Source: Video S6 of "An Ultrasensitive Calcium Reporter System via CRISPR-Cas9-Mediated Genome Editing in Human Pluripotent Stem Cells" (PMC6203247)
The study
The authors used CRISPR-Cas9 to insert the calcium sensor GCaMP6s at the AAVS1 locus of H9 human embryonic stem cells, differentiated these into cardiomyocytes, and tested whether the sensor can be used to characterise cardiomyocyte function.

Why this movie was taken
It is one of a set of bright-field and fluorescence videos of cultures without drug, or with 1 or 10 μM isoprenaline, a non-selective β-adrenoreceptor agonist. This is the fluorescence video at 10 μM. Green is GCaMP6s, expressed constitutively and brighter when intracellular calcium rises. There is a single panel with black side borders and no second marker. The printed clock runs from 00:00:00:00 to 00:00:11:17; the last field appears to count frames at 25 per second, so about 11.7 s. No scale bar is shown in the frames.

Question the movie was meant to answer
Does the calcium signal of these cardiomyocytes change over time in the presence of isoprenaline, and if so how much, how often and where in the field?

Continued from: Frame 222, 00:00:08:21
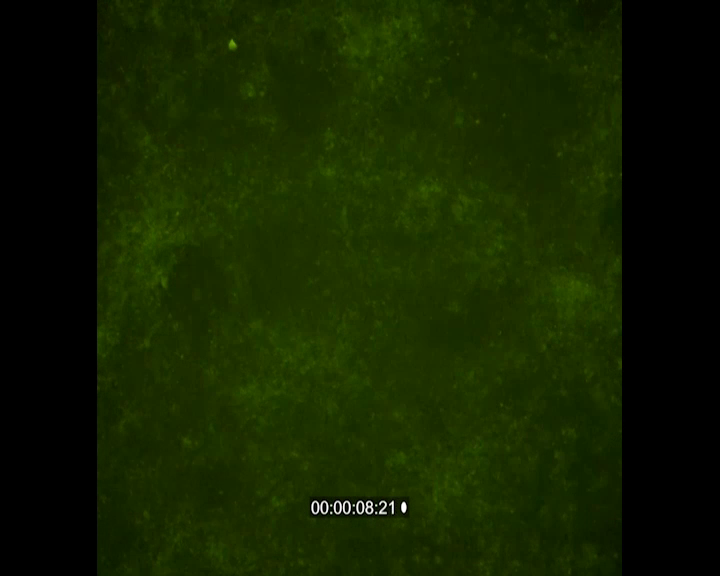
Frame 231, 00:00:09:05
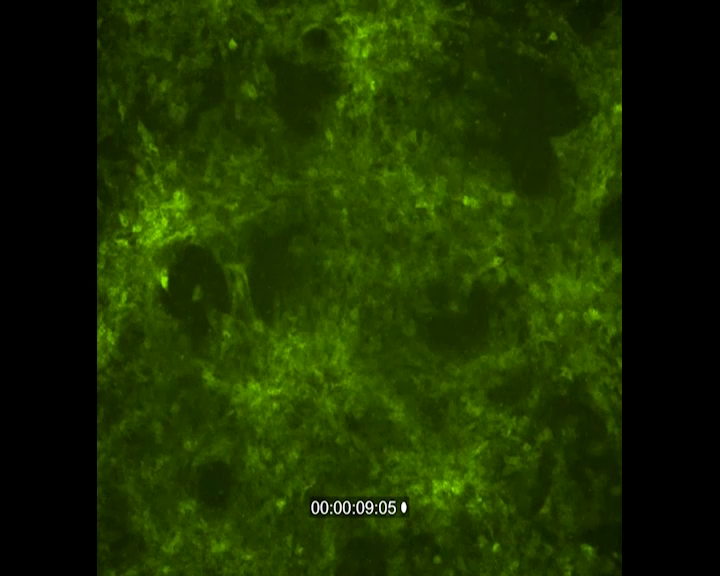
The sheet fires its fifth calcium transient on schedule, so the pacemaker holds its rhythm. GCaMP6s rises across the field between clock 8:22 and 8:24, stays level to 9:01 while one image is repeated, jumps at 9:02 and gains a little more by 9:05. Calcium entry and ryanodine-receptor release are thus again outpacing removal. From the steep rise at 7:00, the interval is about 2.1 s, or 29 beats per minute.

Because new images come only about every 0.1 s, beat intervals of 2.0 and 2.1 s cannot be told apart. The spread of firing can still be ordered by how far each region has risen in a shared image: at 8:24 the sheet below the oval is ahead, and the cells around the largest gap and right-edge patch lag. This order has now repeated in five beats, which fits one stable entry side for excitation better than chance variation, although the pacemaker itself may lie outside the field.

The dense patches, the oval's edge and inner cells and the neighbouring strand rise together, as does the compact cell beside the largest gap; the one outside the oval barely does. Isoprenaline may be sustaining this rhythm, but no acceleration shows.

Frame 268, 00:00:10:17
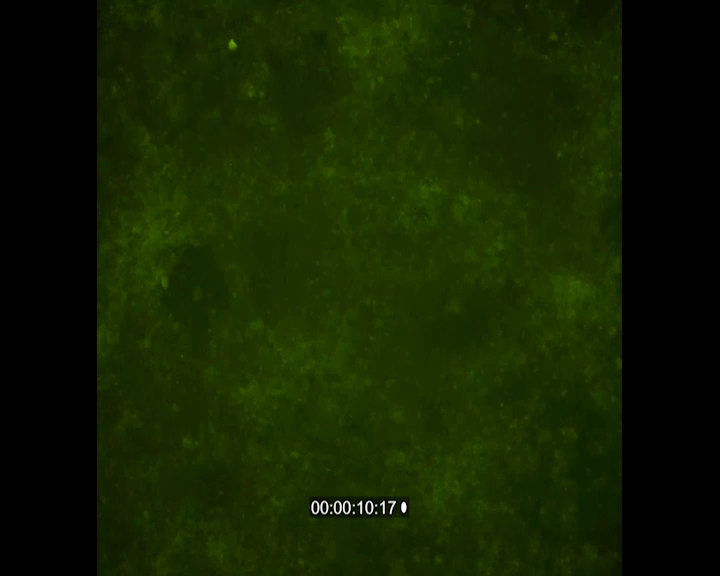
The sheet completes its fifth calcium transient and returns close to diastole. GCaMP6s rises slightly to a maximum around clock 9:08, has lost about a third of its rise by 9:17, keeps falling to 10:05, then flattens toward 10:17. Removal by SERCA and sodium-calcium exchange has probably overtaken release and entry, with a peak about 0.3 to 0.4 s after the steep rise, as in earlier beats. The signal takes about 0.5 s to lose half of its rise. Purified GCaMP6s itself takes about 0.35 s to lose half of its fluorescence once calcium is removed (PMC5138832), so the sensor shapes much of this fall, and faster reuptake under isoprenaline could be hidden.

The dense patches, oval's edge and inner cells and neighbouring strand fade together, supporting their shared rhythm. The right-edge patch recovers slightly late and again stands out at the end, while the compact bright cell outside the oval persists, so its steady signal is not following the sheet's beat.

No sixth upstroke appears within 1.6 s of the fifth; the rhythm predicts one near 11:05. The consistent shape and timing show stable cycling.

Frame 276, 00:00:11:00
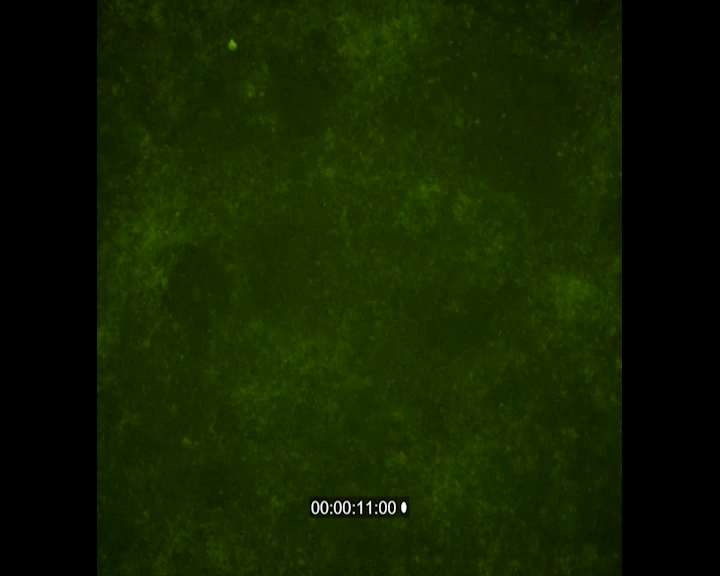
The sheet rests near diastole between its fifth beat and an expected sixth. GCaMP6s fades only slightly over these 0.3 s, with no coordinated rise, so SERCA and the sodium-calcium exchanger probably have little of the last load left to remove. The grain of the sheet changes abruptly at clock 10:18 without a matching rise in signal, which is more likely a video-compression refresh than local calcium release.

The oval's edge and inner cells fade further into their surroundings, while the compact bright cell outside it is unchanged. The right-edge patch still stands out 1.9 s after the upstroke and is barely fading. This favours a higher resting signal, from cell density, sensor level or calcium, over slower clearance.

This interval already corresponds to fewer than about 31 beats per minute. With the previous 2.1 s spacing, the next steep rise is due near 11:04, so its absence here shows neither a missed beat nor any quickening under isoprenaline.

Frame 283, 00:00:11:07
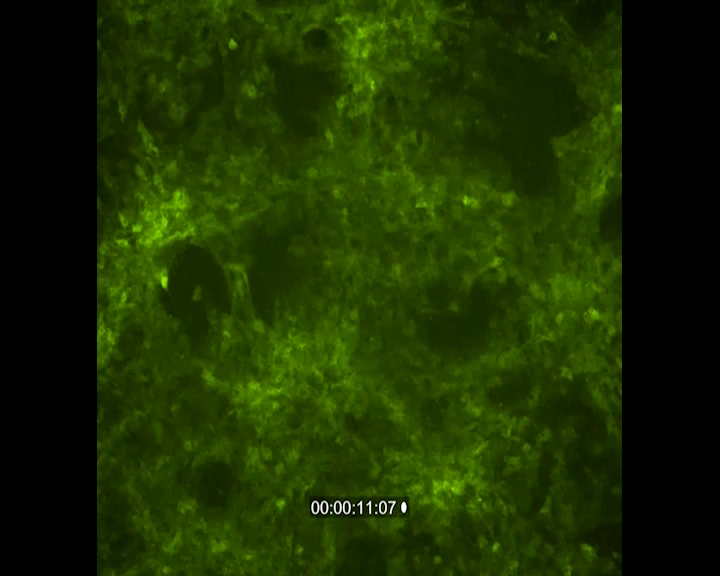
The sheet fires its sixth calcium transient on time, so its pacemaker has kept an interval of about 2.0 to 2.1 s, or 29 to 30 beats per minute, through five intervals. GCaMP6s lifts slightly by clock 11:01, is far brighter by 11:05, holds at 11:06 and steps up again at 11:07, as L-type entry and ryanodine-receptor release outpace removal. The steps are camera images about 0.1 s apart.

At the foot, the sheet below the oval is about twice as far through its rise as the cells around the largest gap, so the firing order holds in all six beats. The dense patches, the oval's edge cell and the neighbouring strand brighten in that first image too. The right-edge patch, among the brightest at rest, gains later and is overtaken by the dense patches. The compact bright cell outside the oval still gains less than its surroundings.

In companion recordings of the same field, the one that is probably undrugged beats about 16 times a minute and the one probably at 1 μM about 26. The steady 29 here fits a β-adrenergic speeding that was complete before filming, without proving it.

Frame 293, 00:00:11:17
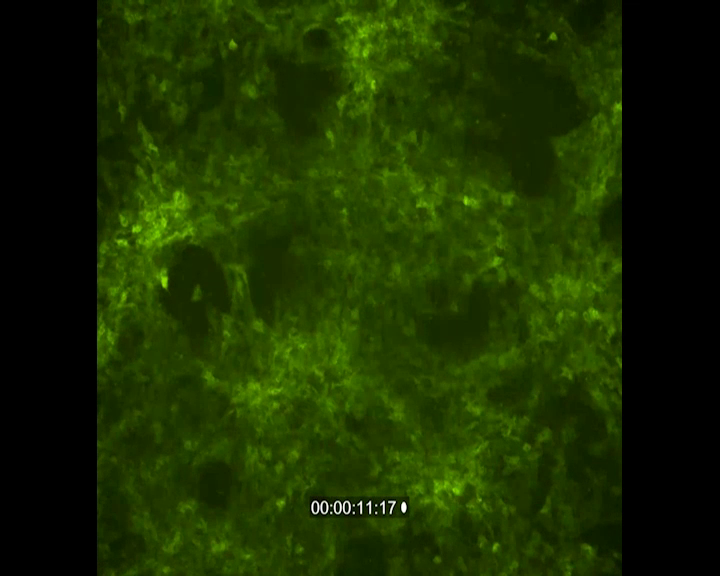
The sheet passes the top of its sixth calcium transient as removal begins to overtake release and entry. GCaMP6s climbs slightly until about clock 11:10 to 11:12, then levels off and has lost roughly an eighth of its rise by 11:17. The maximum again comes 0.3 to 0.4 s after the steep rise, as in earlier beats. The sensor's lag probably broadens this top, so cytosolic calcium may be falling faster than the signal. The recording ends before the steep decay, so this beat's recovery cannot be compared with the others.

The dense patches, the oval's edge and inner cells and the neighbouring strand stay bright together, while the compact bright cell outside the oval is little changed.

Over the movie, calcium rises six times, about every 2.0 to 2.1 s, across nearly all the sheet, with similar shape. Each beat adds nearly the same amount of signal, but the resting level sinks by about 14%, in the unresponsive gaps as well as the sheet, so bleaching or a fading lamp explains it better than falling diastolic calcium. Isoprenaline probably set this stable rhythm before filming began, since a companion recording that is probably undrugged beats about half as often.

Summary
These stem-cell-derived cardiomyocytes form a sheet whose calcium cycles as a unit. From other work, action potentials spread through gap junctions, L-type entry triggers ryanodine-receptor release, and SERCA and the sodium-calcium exchanger clear the load. GCaMP6s reports only the calcium, smoothed by its own kinetics.

The sheet was finishing an earlier decay at clock 0:00. It then fired six transients, with upstrokes starting near 0:19, 2:20, 4:20, 6:22, 8:24 and 11:01. Each peaked about 0.3 to 0.4 s after its steep rise. The first five then lost half of their rise in about 0.5 s and flattened toward diastole (2:04 late in the decay, 8:21 just before a beat). The sixth had begun to fall at 11:17, when recording ended. From 1:18 to 2:03 one image is repeated, so the plateau there is not physiology. Dense patches gained most on every beat. New images came only about every 0.1 s, but in all six beats the sheet below the oval gap was ahead and the cells around the largest gap and right edge trailed by tens of milliseconds, so excitation probably entered from the same side each time.

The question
Calcium clearly changes over time: it rises every 2.0 to 2.1 s, about 29 beats per minute, without visible acceleration. The whole-field signal rises 41 to 49% above its pre-beat level, and roughly doubles in the dense patch above the oval; these are raw video values with background included. The rise spans nearly the whole sheet, while the gaps hardly change. The size of each beat is steady; the resting level sinks by about 14%, in the gaps too, probably through bleaching or a fading lamp. Compare 2:04 and 8:21 (low) with 4:22 (rising) and 11:17 (just past peak).

Companion recordings of the same field give a comparison. From their order, the probable undrugged one fires every 3.7 to 3.9 s (about 16 per minute) and the probable 1 μM one every 2.2 to 2.3 s (about 26). Isoprenaline thus probably sped the rhythm, most of it by 1 μM, as expected in these cells: in stem-cell-derived cardiomyocytes its half-maximal effect on rate is near 18 nM (PMC11190318). The relative size and the decay of the transient are about the same as in the undrugged recording, so no faster reuptake is visible, but the sensor's own slow decay (PMC5138832) could hide it. One culture, inferred doses and possible effects of recording order or temperature keep this from being proof.

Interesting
1. Several gaps nearly blend with the resting sheet at 8:21 but stand out sharply at 11:17, because the sheet rises and they do not. A companion bright-field view shows smooth areas there, with little beat motion and faint rounded features that could be flat cells. They may hold quiescent or non-muscle cells with sensor at low calcium, or only scattered light from the sheet. Confidence is low. Troponin and nuclear staining and ionomycin would tell.

2. The right-edge patch is the brightest broad area at rest (2:04, 8:21), gains less than the patch above the oval (11:17) and both fires and recovers late. Late firing accounts for the slow look of its recovery; its high resting signal may be raised diastolic calcium, or more cells or sensor. The pattern is fairly certain, its cause is not. Ratiometric calcium dye and calibration with ionomycin and EGTA could separate these.

3. The compact cell outside the oval stays bright and gains only a few percent per beat, less than its surroundings, so scattered light could explain even that. It stays well below the display maximum, so display saturation is not hiding a rise. It may be calcium-overloaded, dying, autofluorescent or simply uncoupled. A viability dye, and dye transfer or connexin-43 staining, would help.

